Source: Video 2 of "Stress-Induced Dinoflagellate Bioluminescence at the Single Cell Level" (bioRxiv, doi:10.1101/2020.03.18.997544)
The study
The authors hold single cells of the marine dinoflagellate Pyrocystis lunula on a glass micropipette, during the night phase of their light/dark cycle, and stimulate them with a second pipette. This either directs a jet of growth medium at the cell or presses on it directly, with controlled depth and speed. They record deformation of the cell and any light it emits.

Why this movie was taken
It is an example recording of one stimulated cell. The caption says only "Video2", so which stimulus is used is unsure; no second pipette is visible in the first or last frame, so the fluid jet seems more likely. Single greyscale panel, sCMOS camera, 63x water-immersion objective, inverted microscope. No fluorescent marker is described; light from the cell itself would appear as added brightness. A rigid cell wall encloses the cell; at night the chloroplasts lie in the cytoplasmic core. Cells are about 40 µm by 130 µm. Frame interval and scale bar are not given; many frames are duplicates.

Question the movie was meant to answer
How do the cell's shape and light output behave over time around a mechanical stimulus?

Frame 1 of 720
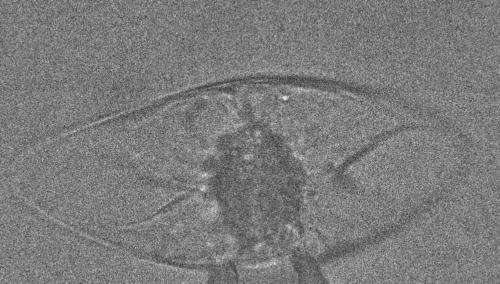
At rest in its night phase, this single *Pyrocystis lunula* cell is primed to flash but not flashing. Its rigid wall encloses a large, clear vacuole. The absorbing mass at mid-cell is the cytoplasmic core, where the chloroplasts gather at night, and thin strands running from it toward both tapered ends are probably cytoplasm crossing the vacuole to the layer under the wall. The holding micropipette grips the cell's flank, its two walls just visible there, and the outline is smoothly convex with no dent.

In dinoflagellates generally, deforming the cell is thought to stretch the membrane, raise cytosolic calcium and trigger an action potential along the vacuole membrane. Protons then flow from the acidic vacuole into scintillons, small light-producing organelles, and the drop in pH activates luciferase to oxidise luciferin. The flash probably serves to startle grazers or expose them to their own predators.

The experiment asks how much, and how fast, the wall must be deformed to fire this cascade. No stimulus is visible yet, and no broad glow rises above the noisy background; the small bright specks around the core are more likely refractile granules or vesicles than emission.

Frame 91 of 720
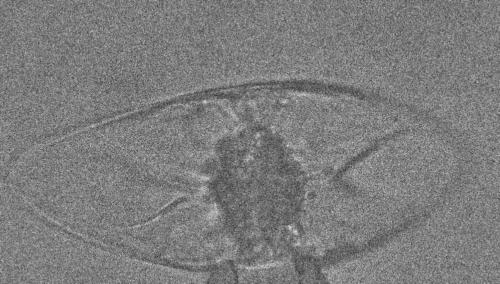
The wall is being pushed inward, slowly and slightly, while the cell stays dark. The upper flank, opposite the holding pipette, has flattened and moved toward the core by roughly 3% of the cell's width, much of it early, then with a near pause before sinking again. The held flank at the pipette has barely moved, but both tapered arms and their strands have sagged about 1-2% of the width toward the held side, so the cell is also bending over its support. No pipette tip touches the wall; a broad, shallow flattening that carries the arms along would fit the start of a fluid jet.

The core has moved less than the wall, so the gap between them has narrowed. A bright granule under the wall shifted inward with it, suggesting it sits in the peripheral cytoplasm. Vesicles beside the core changed position, perhaps through ongoing cytoplasmic streaming.

No broad brightening accompanies the deformation. Probably this strain, or its slow rate, has not yet reached the threshold for the calcium signal and vacuolar action potential.

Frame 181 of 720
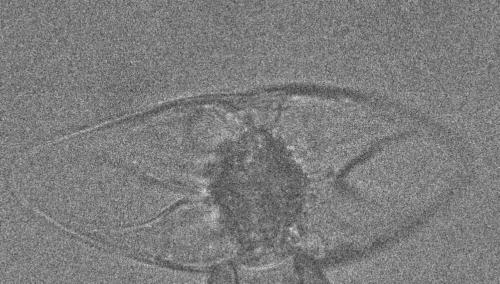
The wall is now bending locally: the broad flattening has gradually become a shallow dent above the core, still without a flash. The wall over the core, convex at first, turns slightly concave by the end, having sunk by roughly another 4% of the cell's width. The shoulder to its right has sunk less and the held flank barely at all, so tilt or drift alone cannot explain the change. A walled cell loaded at one spot would be expected to flatten first and then dent, concentrating bending there. No pipette tip is visible, which still suits a jet.

Beneath the dent, the core has hardly moved, so the cytoplasm bridging core and wall is being squeezed into a shorter gap. A thin strand there has become distinct, perhaps because it was displaced into focus or remodelled.

No broad brightening appears, so this slow, local strain has probably not triggered synchronous scintillon firing; a smaller calcium signal would be invisible here.

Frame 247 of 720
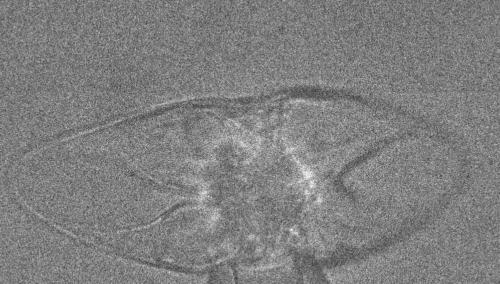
The cell has fired: continued indentation has probably crossed a threshold, and scintillons are now emitting. The dent above the core deepens by another 3-4% of the cell's width at a steady pace while the cell stays dark. Light then appears at about frame 241, once the wall has sunk some 10% of the width relative to the held flank, and climbs through frame 247. The wall makes no matching jump, so this looks like a trigger rather than light graded with strain.

The glow gains most in two places, the cytoplasm beneath the dent and the core margin facing the right-hand tip, with weaker light on the opposite margin. It fills in the previously dark core, whose chloroplasts have probably not dispersed so quickly; emission from cytoplasm above or below them could mask their absorption. The surrounding medium does not brighten similarly, arguing against a lamp change.

The tapered ends show no added light. Emission is therefore concentrated in core-associated cytoplasm, probably where scintillons meet the vacuolar membrane and receive protons. All parts of the core start within the same sampled step, as a fast membrane signal would produce, so no spread from one site can be resolved. Calcium and the action potential remain inferred.

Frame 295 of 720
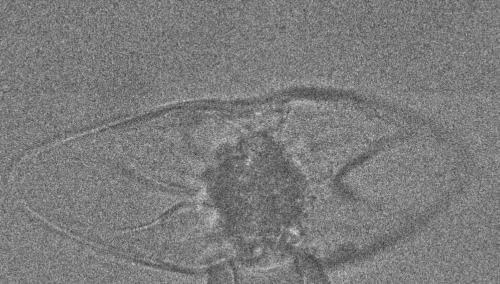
The flash peaks just after the interval opens and then dies away, although the wall stays dented and is still sinking slowly, so holding or slowly adding strain is not enough to sustain emission. Light tops out at about frames 249-253 and falls back almost to its resting level by the end. The core, the margin toward the right-hand tip and the cytoplasm beneath the dent fade together in proportion, with no clear order between sides. No glow spreads into the tapered ends.

The chloroplast-rich core reappears in nearly the same place, supporting the idea that light masked its absorption rather than the chloroplasts dispersing. Patches on the left margin and a speck near the holding pipette persist as they were before the flash, so part of their brightness is probably refractile material.

Underneath, the vacuolar membrane has probably repolarised, ending proton influx and letting scintillon pH recover; luciferin use could also contribute. The wall's sinking has slowed to less than half its earlier rate, adding only about 1% of the cell's width. Stopping as loading slows fits a response to changing strain, but a refractory period after firing would look the same.

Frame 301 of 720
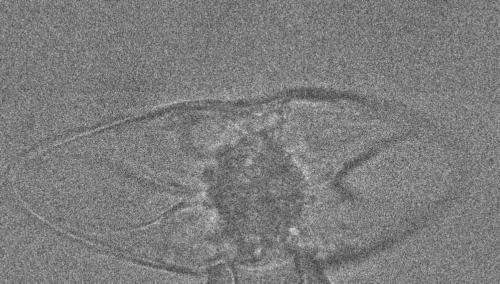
The cell has gone quiet after its first flash, then begins to brighten again at the very end of the interval. It stays dark through frame 299 while still indented. At frame 301 a faint glow rises together in the core, along the margin facing the right-hand tip and beneath the dent, while the tapered ends and the medium do not change. Scintillons have probably started to acidify again, so the quiet period after the first flash has not left the cell fully refractory.

The dent keeps nearly the same depth over these few frames, but the wall has never stopped sinking slowly, so the strain was not held constant. A delayed response to that continuing load and a spontaneous refiring both remain possible.

The bright patches beside the core hold steady until this rise and look as they did before any flash, so they are probably at least partly refractile cytoplasm. The core remains compact, with no sign of wholesale chloroplast dispersal.

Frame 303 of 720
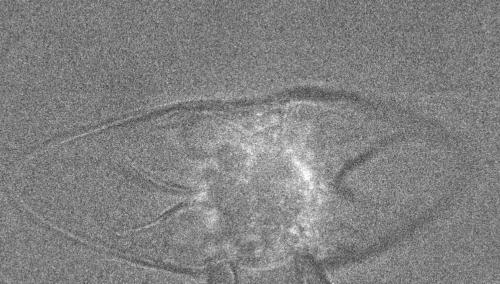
The second flash takes off, so the cell has recovered enough to repeat the response and is not fully refractory. In one sampled step the faint glow becomes strong in the cytoplasm around the core and partly masks the chloroplasts' absorption again, while the surrounding medium stays unchanged. The margin facing the right-hand tip and the cytoplasm beneath the dent gain most, as in the first flash, with weaker glow toward the left margin and the holding pipette. The tapered ends add nothing. The rim facing the right-hand tip is therefore a strong emission site, probably a dense population of scintillons against the vacuolar membrane.

This flash already exceeds the peak of the first. Either more scintillons are recruited or each emits more, perhaps because the first response left calcium raised or because the wall is now bent further.

Neither the wall nor the strands jump as the light rises. The wall and the left arm are only creeping inward, slightly faster than just after the first flash, so a sudden blow or tilt did not set this flash off. Continued slow loading could have, and a delayed spontaneous firing remains possible.

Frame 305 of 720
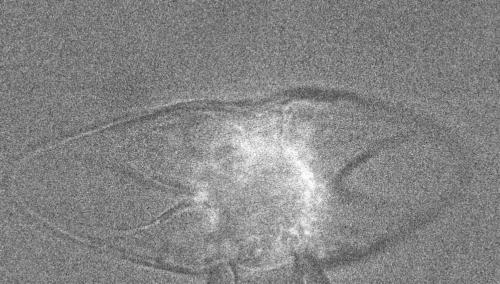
The second flash is still building, so more scintillons are firing or those already active are emitting more strongly. The margin facing the right-hand tip brightens further, and its short bright segment becomes a nearly continuous arc reaching from the cytoplasm under the dent down toward the holding pipette. The dent side gains most clearly, and a diffuse glow further masks the chloroplasts.

Such rapid filling-in is what a vacuolar action potential would produce as it opens proton entry to many scintillons almost together. Light spreading outward from the first bright segment would look similar to slower sites rising above the noise, so propagation is not established. The left margin gains least; its patches were bright before any flash, so their contrast is partly refractile, with some added emission or scattered light on top.

The dent persists and neither the wall nor the strands make a distinct movement. The light is therefore rising much faster than the load is changing, as expected once the cascade has been triggered.

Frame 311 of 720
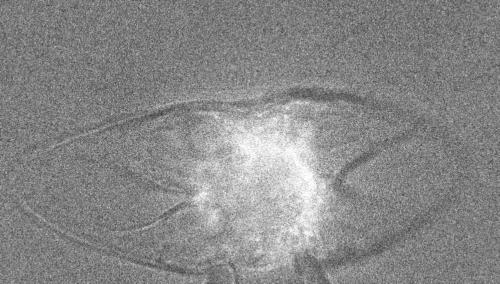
The second flash keeps growing but its rise slows: the glow spreads across the whole core, climbing most in the first step and then by smaller and smaller amounts. The arc facing the right-hand tip thickens inward and merges with the glow under the dent, while the chloroplast-rich centre, still fairly dark before, is now largely masked.

Scintillons above and below the chloroplasts have probably joined those at the margin, although light scattered from the bright arc could also fill the centre. The slowing could mean that the scintillons recruited so far are nearly all acidified, or simply a pause before others join; the light alone does not tell which. The left side of the core is still the dimmest and the tapered ends stay dark, so emission remains concentrated on the core's right and dent-facing sides.

The dent barely changes during this rise, so the brightening is not following indentation depth; once triggered, the cascade probably runs on its own.

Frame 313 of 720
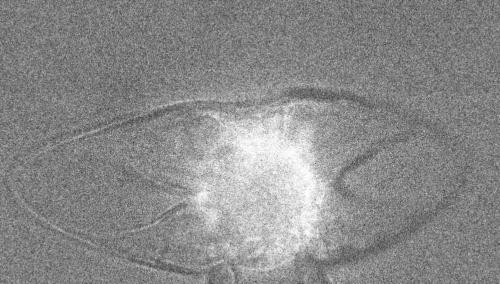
The second flash steps up again after its brief slowing, so emission rises in at least two stages rather than one smooth surge. This time the gain is largest through the core's centre and upper left, and smaller in the arc facing the right-hand tip and the band under the dent, which were already bright. The glow also fills further down toward the holding pipette.

A second stage could be a second vacuolar action potential following closely on the first, or a later group of scintillons, slower to acidify, over and beside the chloroplasts. The margin and dent side lead and the centre and left follow, but scattered light adds to the diffuse centre, so a travelling wave is not shown. The tapered ends remain near background.

The dent keeps almost the same depth and the wall and strands do not jump, so no new mechanical event is visible at this step. Refocusing is unlikely to explain such broad brightening while the cell's outline stays put.

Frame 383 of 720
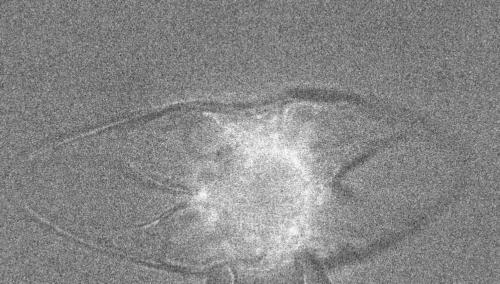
The second flash peaks early in this interval and then decays, much more slowly than it rose. The glow spreads a little further, mainly through the core and toward its left, reaches its maximum at about frame 319, sags gently, then fades faster, losing about 30% of its gain over the core by the end. The chloroplast-rich centre dims and dark patches, probably chloroplasts, re-emerge at its upper left, while the broad arc facing the right-hand tip thins to a rim.

A rapid rise followed by slow decay suggests near-synchronous proton entry, then gradual recovery of scintillon pH, use of luciferin, or both; the movie cannot separate these. The whole core fades together, somewhat earlier on the left, without light moving into the tapered ends. A compact spot near the holding pipette and the left-margin patch stand out as the diffuse glow falls, so both are probably partly refractile.

The wall sinks slightly further at first and then stalls for much of the fade. As in the first flash, light falls without the wall recovering, and here it falls while the wall is almost still, which suits a response to changing strain. This flash fades more slowly than the first, perhaps because repeated or prolonged activation slows the recovery.

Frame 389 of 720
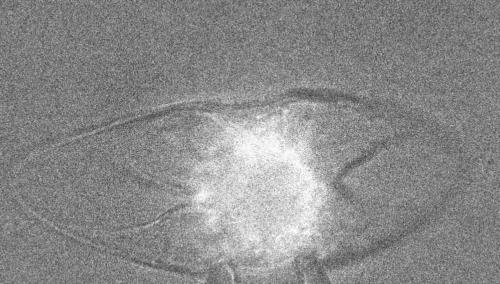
The cell brightens again before its second flash has fully decayed, so this is either a third flash or a reactivation of the second. The glow begins returning within a step, at about frame 385, then strengthens progressively beneath the dent, along the arc facing the right-hand tip and through the core, masking the dark patches at the core's upper left, where the gain is greatest. The tapered ends stay near background.

Proton entry has probably resumed, through a new vacuolar action potential or renewed calcium release. Because largely the same regions relight, complete luciferin exhaustion is unlikely to explain the preceding fade; recovery of scintillon pH is more plausible, although fresh scintillons in those regions could contribute.

The wall over the core, which had stalled, has just begun to sink again, by less than half a percent of the cell's width, and the left arm moves with it. Renewed loading at the moment of relighting favours changing strain as the trigger, though the movement is small and spontaneous refiring is not excluded.

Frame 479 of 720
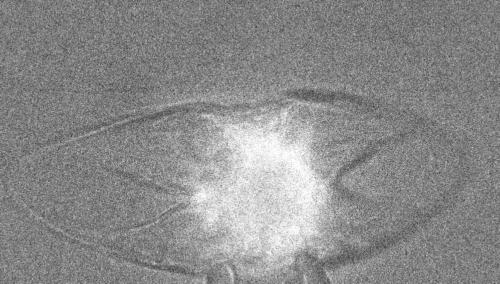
The cell now sustains a strong glow instead of letting it fade as the earlier flashes did. The light reaches a plateau early, sags slightly until about frame 440, then climbs again to its highest level over the core at about frame 460 before starting to fall, first on the left. The centre stays greyer than the rim, probably because chloroplasts still absorb part of the light, and the tapered ends remain dark.

Sustained output implies that scintillons remain acidified or are repeatedly reacidified, with enough luciferin to continue. The mid-interval rise is a distinct reactivation, so repeated vacuolar action potentials fusing into one glow would fit; prolonged calcium elevation and proton entry could still underlie the plateau.

The wall keeps sinking during the plateau, reaching its deepest at about frames 433-439, some 13% of the cell's width relative to the held flank, and then eases back slightly. The reactivation starts as that movement reverses. The tapered arms and strands turn back at the same time, so the load on the whole cell has probably changed; continued loading, then its easing, could have kept restimulating the cell.

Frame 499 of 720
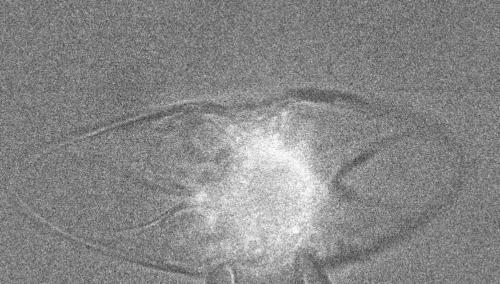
The sustained glow is now giving way, so the cell is no longer keeping enough scintillons acidified to hold its output. Light slips slowly at first, then falls faster, with no new flash. The upper-left side of the core loses its glow most visibly and its dark patches, probably chloroplasts, emerge again. The arc facing the right-hand tip dims too but remains among the brightest sites, alongside the cytoplasm under the dent.

This left-before-right order matches the second flash's decay. Scintillons are probably sparser or less strongly activated on the left, so their light drops below the noise sooner; a faster pH recovery there would look the same. Luciferin may also be running low after such prolonged emission, which a later relighting at comparable strength would argue against.

The wall and both arms are almost motionless here. Light is therefore falling at near-constant strain, without the wall springing back, so the earlier plateau cannot be explained by indentation depth alone, and a response that needs changing strain fits better.

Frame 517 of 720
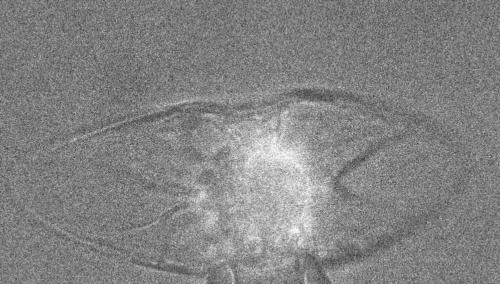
The cell keeps winding down its prolonged emission, and no new flash interrupts the fall. Light drops in small, steady steps rather than all at once, as expected if scintillons across the core are gradually regaining their resting pH or running short of luciferin, with little fresh proton entry.

The diffuse glow through the core's centre and just outside its right edge fades, leaving a thinner arc from the cytoplasm under the dent down toward the holding pipette. That arc now traces the core's boundary more sharply, supporting dense scintillons between the chloroplast mass and the vacuole; much of the central haze was probably scattered or out-of-focus light. Granules on the left margin and near the pipette stand out as the haze falls, so they are probably partly refractile, though they remain brighter than at rest.

The dent persists and the wall, arms and strands stay almost still. The decay at near-constant strain continues, which again suits a response driven by change rather than by depth.

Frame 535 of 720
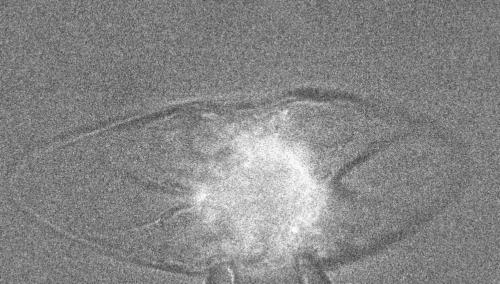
The cell relights from a dim but still glowing state, so its vacuolar membrane has probably fired again and reopened proton entry into the scintillons. The glow keeps falling until about frame 523, then rises steadily and is still climbing at the end. Luciferin has therefore not run out: the light over the core has already returned to most of its earlier plateau, making pH recovery the better explanation for the preceding fade.

The gain is largest along the core's left and upper-left margin, where the light had fallen furthest, and along the arc facing the right-hand tip. The arc also widens outward on its lower half, toward the base of the right-hand strand; scintillons outside the former rim have probably joined in, though scattered light could contribute. The strand junction on the left margin brightens strongly, so real emission arises there on top of any refractile contrast.

The wall, almost still through the preceding fade, starts to ease outward as the light returns, and the arms follow. The movement is under 1% of the cell's width, but it suggests that unloading as well as loading may retrigger the cell. Another recording from this study, in which a cell flashes both when it is pressed and when it is released, makes this plausible.

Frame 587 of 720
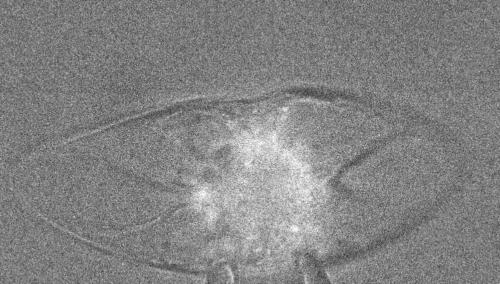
The cell completes its latest flash and is winding down again, so proton entry into the scintillons has probably slowed and pH recovery now dominates. The glow over the core and along the arc facing the right-hand tip peaks early, at about frame 542; the cytoplasm beneath the dent peaks slightly later. Light then falls progressively without a new flash. The peak is somewhat lower than the earlier ones, so some luciferin may have been used up.

The outward spread near the base of the right-hand strand retreats as the arc fades, so that widening was probably emission or its scattered light rather than a lasting shift of cytoplasm. Dark patches, probably chloroplasts, re-emerge at the core's upper left before the arc has dimmed much. By the end the arc, especially its lower half, has lost most of its contrast, while the left strand junction fades more slowly. It is still far brighter than at rest, so slower local recovery is likely, on top of partly refractile material.

The wall is now clearly springing back: its floor rises by about 2% of the cell's width and the dent becomes shallower while both arms also return. The light fades as this recoil gathers speed, so recoil alone does not keep the cell emitting.

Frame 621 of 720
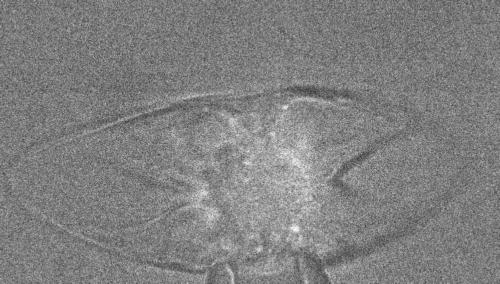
The cell is letting its latest flash run down while the wall continues to spring back without firing another. The glow falls steadily, with no relighting. That tail would fit scintillons regaining their resting pH with little new proton entry, though falling luciferin supply could add to it.

The cytoplasm beneath the dent loses much of its light, leaving thin strands and granules between core and wall. The arc facing the right-hand tip shrinks to a faint rim. The core's centre is still greyer than the dark mass seen at rest, so weak emission probably continues in front of the chloroplasts.

The left strand junction dims clearly and separates into two patches, as slowly decaying emission over partly refractile material would. The compact spot near the holding pipette keeps its contrast against the falling haze, and it is probably a refractile granule.

The dent's floor rises by nearly another 2% of the cell's width, and both arms return with it, so the load on the whole cell is being reduced.

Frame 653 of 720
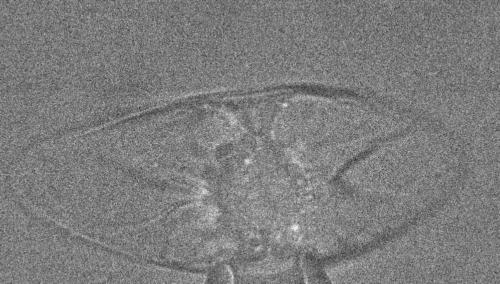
The cell has almost stopped emitting, and its wall is springing outward faster than before without setting off another flash. The remaining glow falls mainly in the first half of the interval, then more slowly. The arc facing the right-hand tip breaks into a few granules, so most of it was emission from scintillons that have now probably regained their resting pH. Lower luciferin supply could contribute.

The wall over the core rises by about 3% of the cell's width and is straighter by the end, with only a trace of the dent, while the held flank barely moves. Per frame, this recoil is at least as fast as the inward push that preceded the first flash, so slow movement alone does not explain the missing flash. The cell is more likely refractory or partly depleted, or outward movement of an already flattened wall is a weaker stimulus.

Beneath the dent, the loss of haze reveals branching strands bridging core and wall. The left strand junction stays bright after the arc has gone, so part of it is probably refractile. The core's centre remains pale, perhaps from faint residual light or some chloroplast rearrangement.

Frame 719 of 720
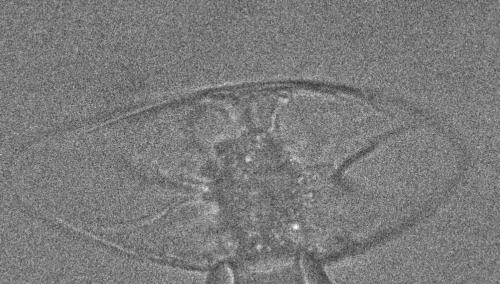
The cell returns toward its dark, unflashing state as its wall springs back most of the way. The core's haze holds briefly, then fades steadily until the chloroplast mass is dark again, though paler than at the start and still darkening at the end. Much of the pale centre was therefore residual light, although some chloroplast rearrangement could remain. Scintillons have probably regained their resting pH, with proton entry largely shut off.

Meanwhile the wall over the core rises by roughly another 4% of the cell's width and becomes smoothly convex, while the held flank hardly moves. It still sits about 4% of the width below its starting position and is still rising, so its recovery is incomplete. Wall elasticity and turgor probably drive this recoil as the load is removed. The granule under the wall moves outward with it, and the strand below it stretches into a clear line, supporting its place in peripheral cytoplasm.

No distinct flash accompanies this recovery, although the wall moves about as fast as it did during the first loading. The cell is therefore probably refractory or depleted, or this direction of movement is less effective. The left junction stays bright, as it was before any flash, so it is probably partly refractile.

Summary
A walled *Pyrocystis lunula* cell appears to convert indentation into light. In dinoflagellates generally, deformation is thought to raise calcium and fire a vacuolar action potential, which sends protons into scintillons and activates luciferase [PMC5029497, PMC5298346]; none of these steps is visible here. From frame 1 to about 239 the wall over the core flattens, then dents by roughly 10% of the cell's width relative to the held flank, while the cell stays dark and its tapered arms sag toward the holding pipette. Light appears at about 241, peaks near 250 and has faded by 299. A much stronger second flash starts at 301, rises in two stages to a peak near 319 and decays until 383. The cell relights at about 385, holds a strong glow, and brightens again from about 441 to 461. It then dims until 523 and relights from 525 to a slightly lower peak near 542. Light stays concentrated around the core, most strongly beneath the dent and along the margin facing the right-hand tip; the tapered ends stay dark. The dent keeps deepening slowly until about 435 (about 13% of the width), then eases back slightly, holds almost still, and springs back from about 525. By 719 the cell is nearly dark and the wall convex, but still about 4% of the width below its start and still rising. Frame interval is unknown, so these are not durations.

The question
The movie answers partly. The cell indents steadily while dark, then flashes abruptly (241), as expected of a threshold or trigger. Afterwards light rises, fades and returns while depth changes little, so output does not follow deformation. It fits changing strain better: light falls while the wall is nearly still (about 345-377 and 479-517), and it returns when the wall resumes sinking (385), reverses (about 441) or starts to recoil (525). These movements are small and slow, the second flash (301) starts during steady creep, and fast late recoil (621-719) gives no flash, so the cause is not proved. Each rise is faster than its decay. The movie cannot give threshold force, strain rate or latency, because the stimulus, interval and scale are not shown. No pipette touches the dent, which favours a jet.

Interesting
First, the cell relights at least four times while still dented, usually near a small change in wall motion. This could mean that loading and unloading both restimulate it, as in another recording from this study where a cell flashes on both pressing and release and its flashes shrink with repetition. Spontaneous refiring or prolonged calcium elevation would also fit. I am confident of the relighting and moderately confident of the link to motion. Calcium imaging or vacuolar voltage recording with the load clamped and measured would separate these.

Second, emission is uneven and stays around the core, although reviews place scintillons in the cell periphery at night [PMC5029497, PMC7084563]. Scintillons may be denser there, peripheral ones may lie above and below the core, or local strain may recruit them. The asymmetry is clear, though chloroplast absorption, focus and scattered light contribute. Mapping scintillons by luciferin fluorescence, then indenting the other flank, would test this.

Third, the late recoil is about as fast as the loading that fired the first flash, yet it fires nothing. The cell may be refractory or depleted after prolonged emission, or outward movement may be a weaker stimulus. Confidence in the comparison is good, in its cause low. Repeating the same ramp after different rest periods, and unloading a cell that has not yet flashed, would tell.

